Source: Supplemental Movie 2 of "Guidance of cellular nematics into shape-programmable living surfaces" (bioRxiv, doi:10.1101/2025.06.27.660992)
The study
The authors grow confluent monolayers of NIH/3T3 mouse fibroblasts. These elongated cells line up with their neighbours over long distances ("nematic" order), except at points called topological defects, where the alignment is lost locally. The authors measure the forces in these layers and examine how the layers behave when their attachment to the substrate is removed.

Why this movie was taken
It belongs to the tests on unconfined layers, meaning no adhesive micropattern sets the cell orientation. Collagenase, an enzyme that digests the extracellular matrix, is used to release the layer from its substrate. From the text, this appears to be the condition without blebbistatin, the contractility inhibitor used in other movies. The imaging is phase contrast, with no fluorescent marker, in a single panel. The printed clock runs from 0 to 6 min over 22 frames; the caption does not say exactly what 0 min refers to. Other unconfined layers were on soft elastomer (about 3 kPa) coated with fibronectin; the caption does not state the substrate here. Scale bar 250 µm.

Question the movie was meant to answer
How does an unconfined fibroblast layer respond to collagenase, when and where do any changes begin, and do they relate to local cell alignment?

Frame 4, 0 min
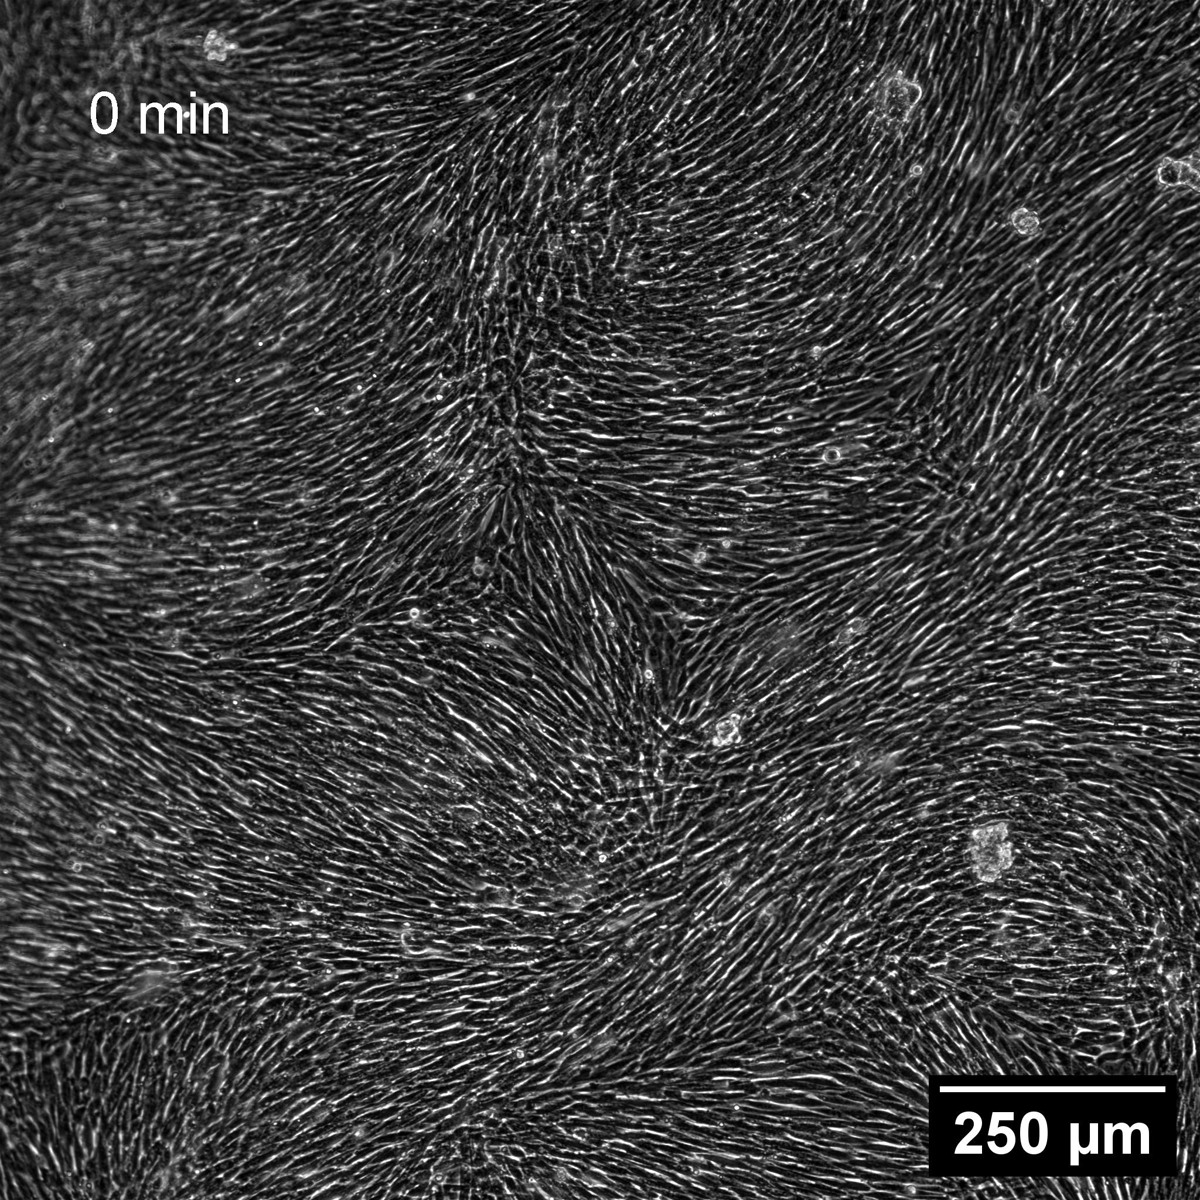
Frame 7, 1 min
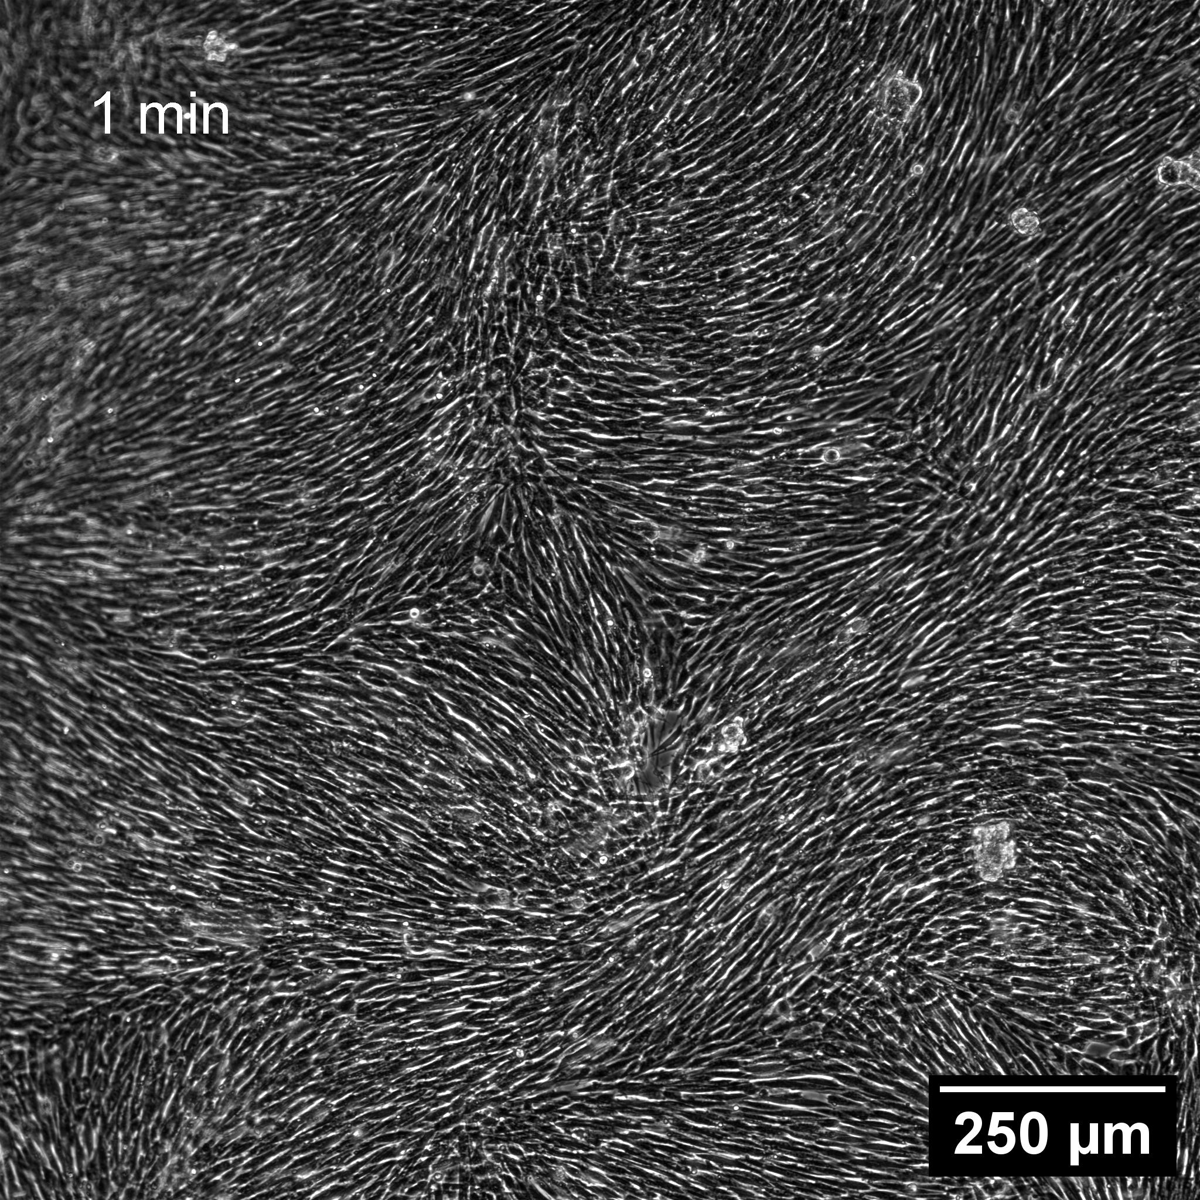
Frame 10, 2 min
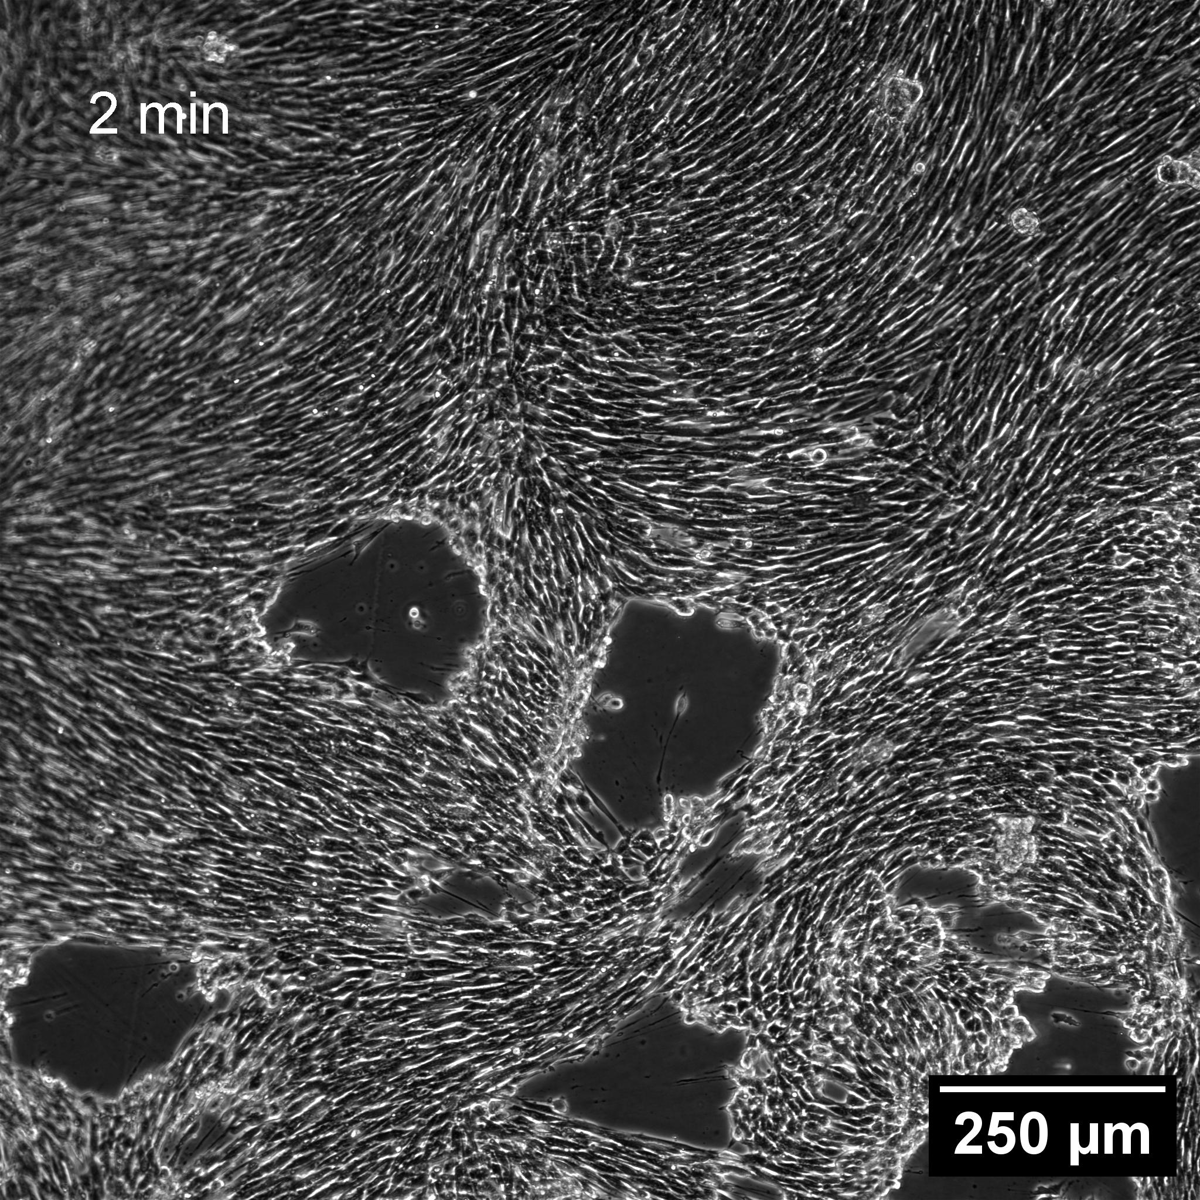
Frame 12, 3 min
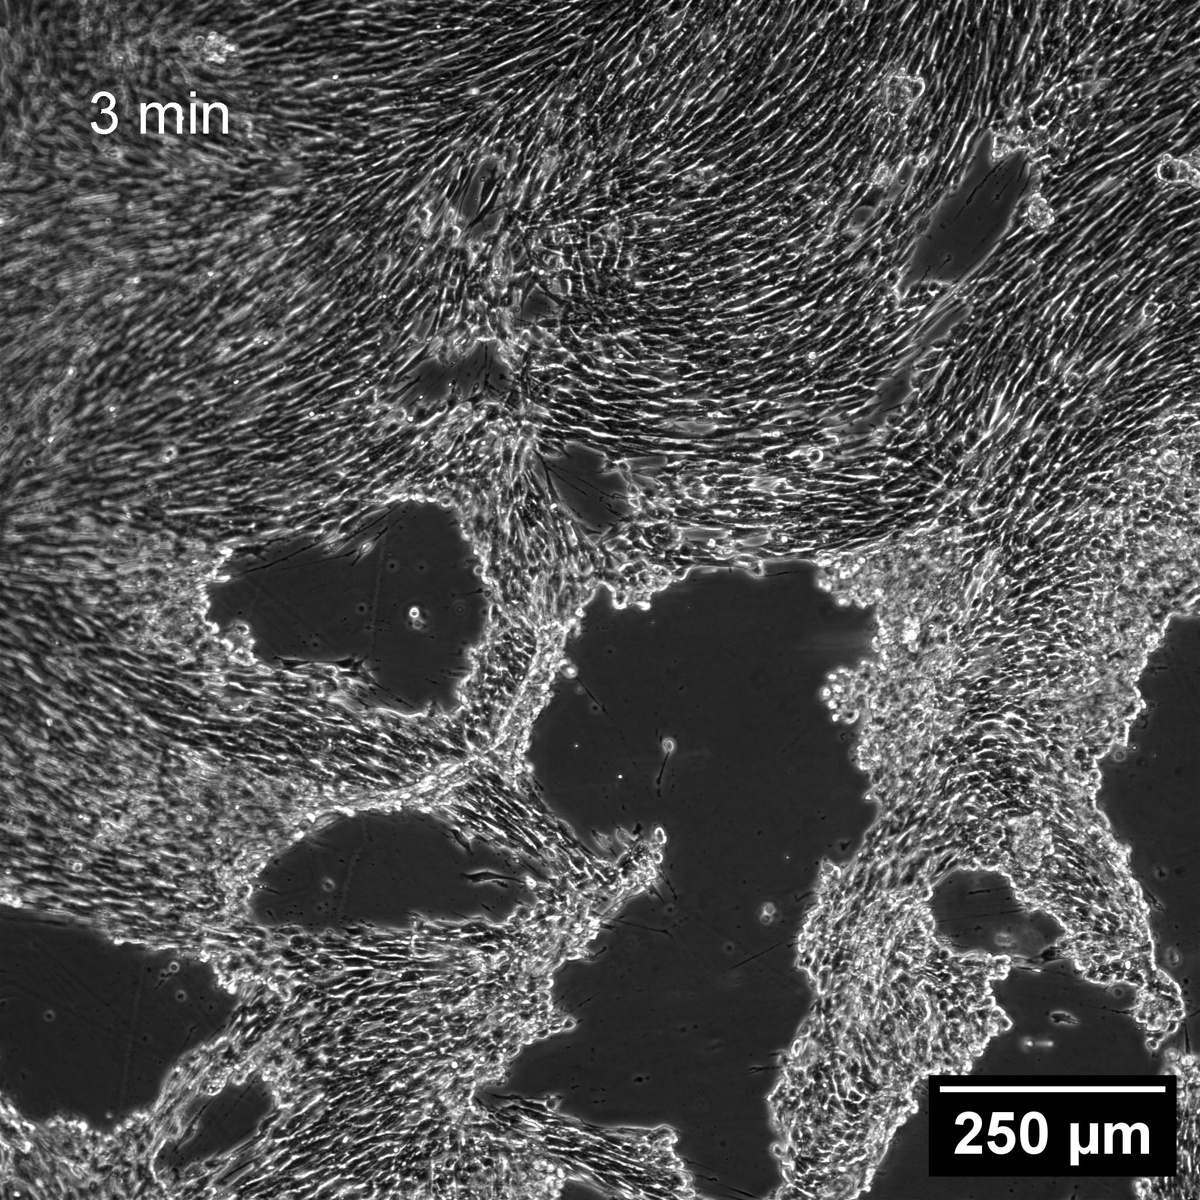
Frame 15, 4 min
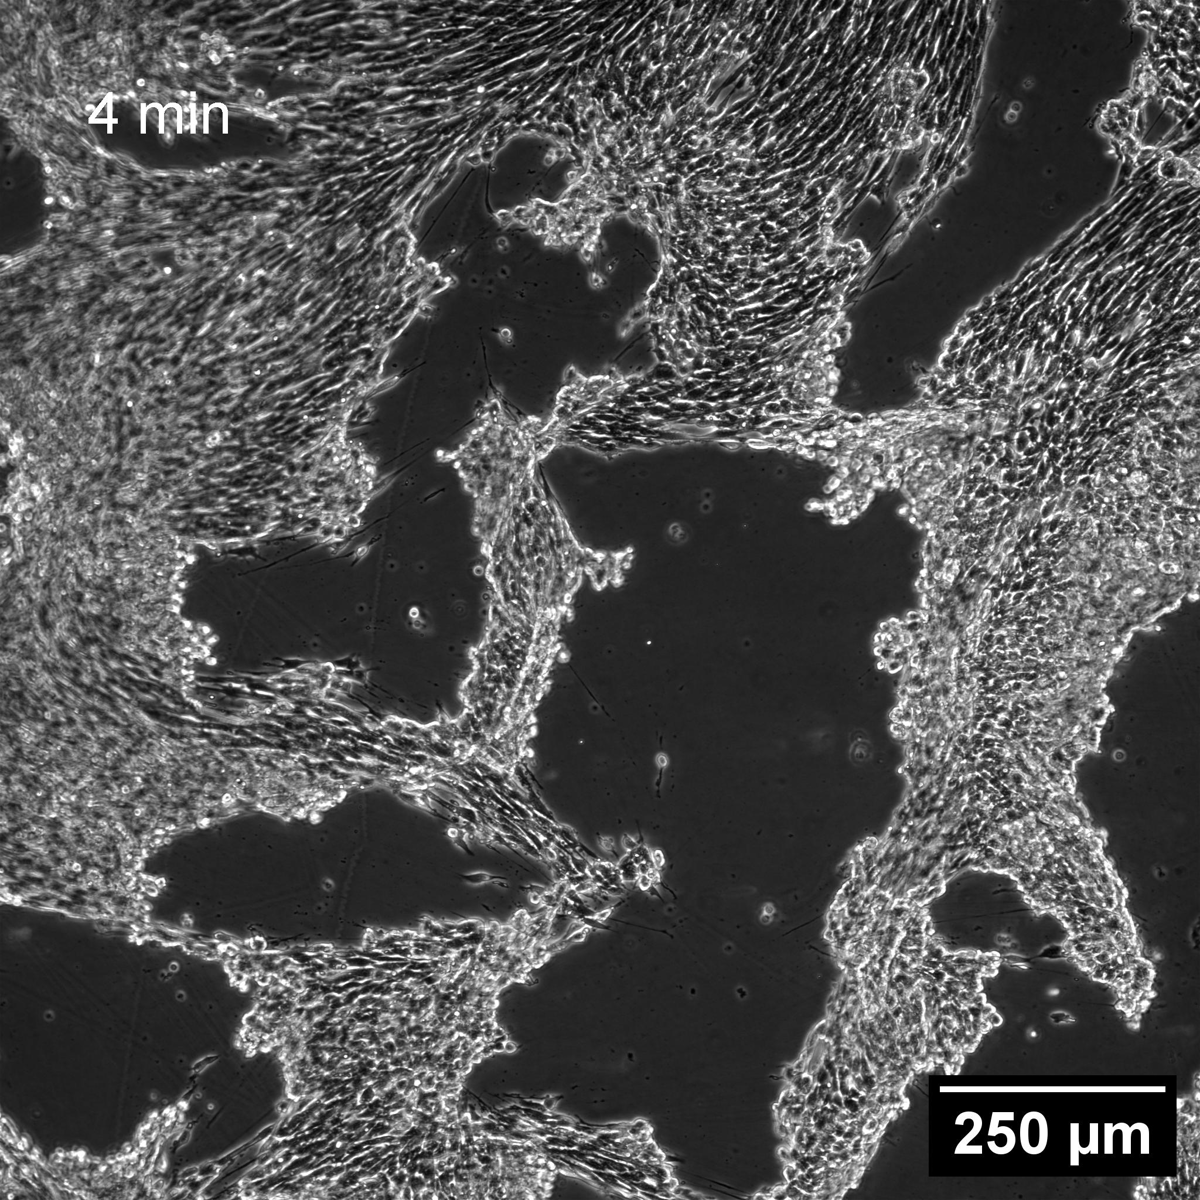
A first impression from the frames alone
A sharp line separates pebbled from still-slender fibroblasts inside continuous tissue, possibly a moving detachment front. Seen: in frame 10 the fibroblasts right of the first hole are mostly slender. One interval later (about 17-20 s) a swath roughly 100-200 µm deep has become short and pebbled, while the arched domain touching it is still slender. The border is only a few cells wide and crosses intact tissue, not just the torn rim. A pebbled patch is also visible at the lower right in frame 8, when little open space exists there. Inference: cell shape may report which parts of the sheet have lost matrix anchorage, with the border marking a peeling front. If so, release beneath the cells could be mapped without a force sensor, and some areas may shorten before they tear. Alternatively, the border is an old domain boundary where cell axis, and so the response, changes.

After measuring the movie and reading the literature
Torn fibroblast sheets shorten along their cells
In one movie of a tense fibroblast sheet torn by an enzyme, cells pointing end-on at a tear became short and pebbled around every tear that could be tested, while cells lying along the tear stayed more slender, and the change followed how far the tissue shortened along its cells; whether the cells had let go of the surface was not imaged.

Fibroblasts pull along their length. Here collagenase loosens a tense layer and it tears. The first reader saw a sharp line between pebbled and slender cells and suggested a moving detachment front.

What cannot be tested comes first. Adhesion, traction and height were not imaged, so detachment at the line is unknown, and there is one movie of this condition.

The pebbled swath is real: coherency, a texture proxy for slenderness, fell from about 0.7 to 0.3 in one interval with negligible drift. The border is narrow, about 17 um, on the upper side only (one strip); along the cells it is gradual.

The firmest result concerns direction. Around tears, cells pointing end-on at the edge were less slender than cells lying along it at 9 of 9 testable holes in frame 12, and at every testable hole in frames 9-11 (4, 6 and 6), though the gap was small at some. Loss of slenderness followed compression along the cells in 71-86 tissue blocks per interval (rho about 0.8) and not strain across them. This fits release of tension carried along cells, which is an inference.

The moving front is weaker. Tracked tissue farther from the tear rounds later on the left diagonal, but the right swath rounds nearly together, and of four holes two show ordered spread clearly, one partly and one not. An earlier sign that rows slip past each other at the sharp line rested on a few vectors and was not reproduced: at most 3 of 17 columns, by a test that might itself miss jumps.

Other results also count against a simple reading. Some unstrained moving points lost slenderness, the domain above the hole did so with little tracked motion, and side-on tissue rounded later at two of four holes. Blurring, tilt or active rounding may contribute. Small strain runs ahead of the border. Shape thus grades with shortening and cannot be used as a map of anchorage. A pre-existing domain boundary is not the whole answer, since cell angle varies smoothly at the border measured.

The link recurs in one of five opened movies, Movie 21, in all three moving intervals; it is weaker in size in Movie 4, and there is no loss of slenderness in Movie 3.

The preprint already reports contraction along the cells and loss of anisotropy on detachment, averaged over island centres (Fig. S8). PMC13274700 shows preferential axial contraction and lost alignment in peeled sheets of the same cells. What is left is the local rule around tears: expected from those results, in one movie, and of modest interest.

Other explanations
(a) Sharp adhesion or peeling front at the border: cannot be decided; about 40%, and compatible with the best explanation. For: ordered spread in 1 of 2 swaths and 2-3 of 4 holes. Against: graded strain ahead, right swath rounds nearly together.
(b) Old domain boundary as the whole cause: about 20%. Against: cell angle varies smoothly at the upper border (20-33 degrees in frame 10), and pebbling crosses the diagonal domain. For: the border lies in the splay beside the horizontal domain and held still for one interval; orientation relative to the tear decides who responds.
(c) Rows slipping at the line: suggested by a first pass with 2-4 vectors but not reproduced. That test's smoothing filter could hide real jumps and it had no positive control, so slip is unproven, not excluded; about 25%.
(d) Active rounding on adhesion loss (PMC10165398): the unstrained losses leave room for it; about 20% as a contributor.
(e) Tilt, thickening or focus adding to the pebbled look: likely a contributor; rounded outlines are nevertheless visible.
(f) Drift or splicing: excluded for frames 1-12.

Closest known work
PMC13274700 (opened, passages) is nearest: NIH/3T3 sheets peel from the edges, contract more along the director (0.70) than across (0.49), and lose alignment. Same: cells, preferential axial contraction, lost alignment, edge-started release. Differs: before/after whole-sheet values, marked transverse contraction too, no tear-by-tear comparison or internal border in the passages read. Left as new: the local, time-resolved link and the orientation rule around tears (9 of 9, one movie). PMC10165398 (opened, passages): active rounding of HeLa cells on partial adhesion loss. PMC13469578 (abstract only): modelled hole formation at defects. PMC10019763 (abstract only): contractile nematic myoblast sheet.

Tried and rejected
Slip line from the first pass: withdrawn after a check. A first column test for it gave jumps in 16-17 of 17 columns, but without outlier rejection or control; positions scattered from 512 to 616, so it is discarded. Front speed of about 6 um/s from one swath: withdrawn as a general figure, as the right swath does not show it. Drift and splicing. Search window of 34 px saturated at rims, replaced by 60 px. Fixed-position front replaced by tracked tissue. Pixel counts in the first rim test are not independent; replaced by counts of tears. Literature searches for tear-driven fronts found nothing closer, which is weak evidence of absence.

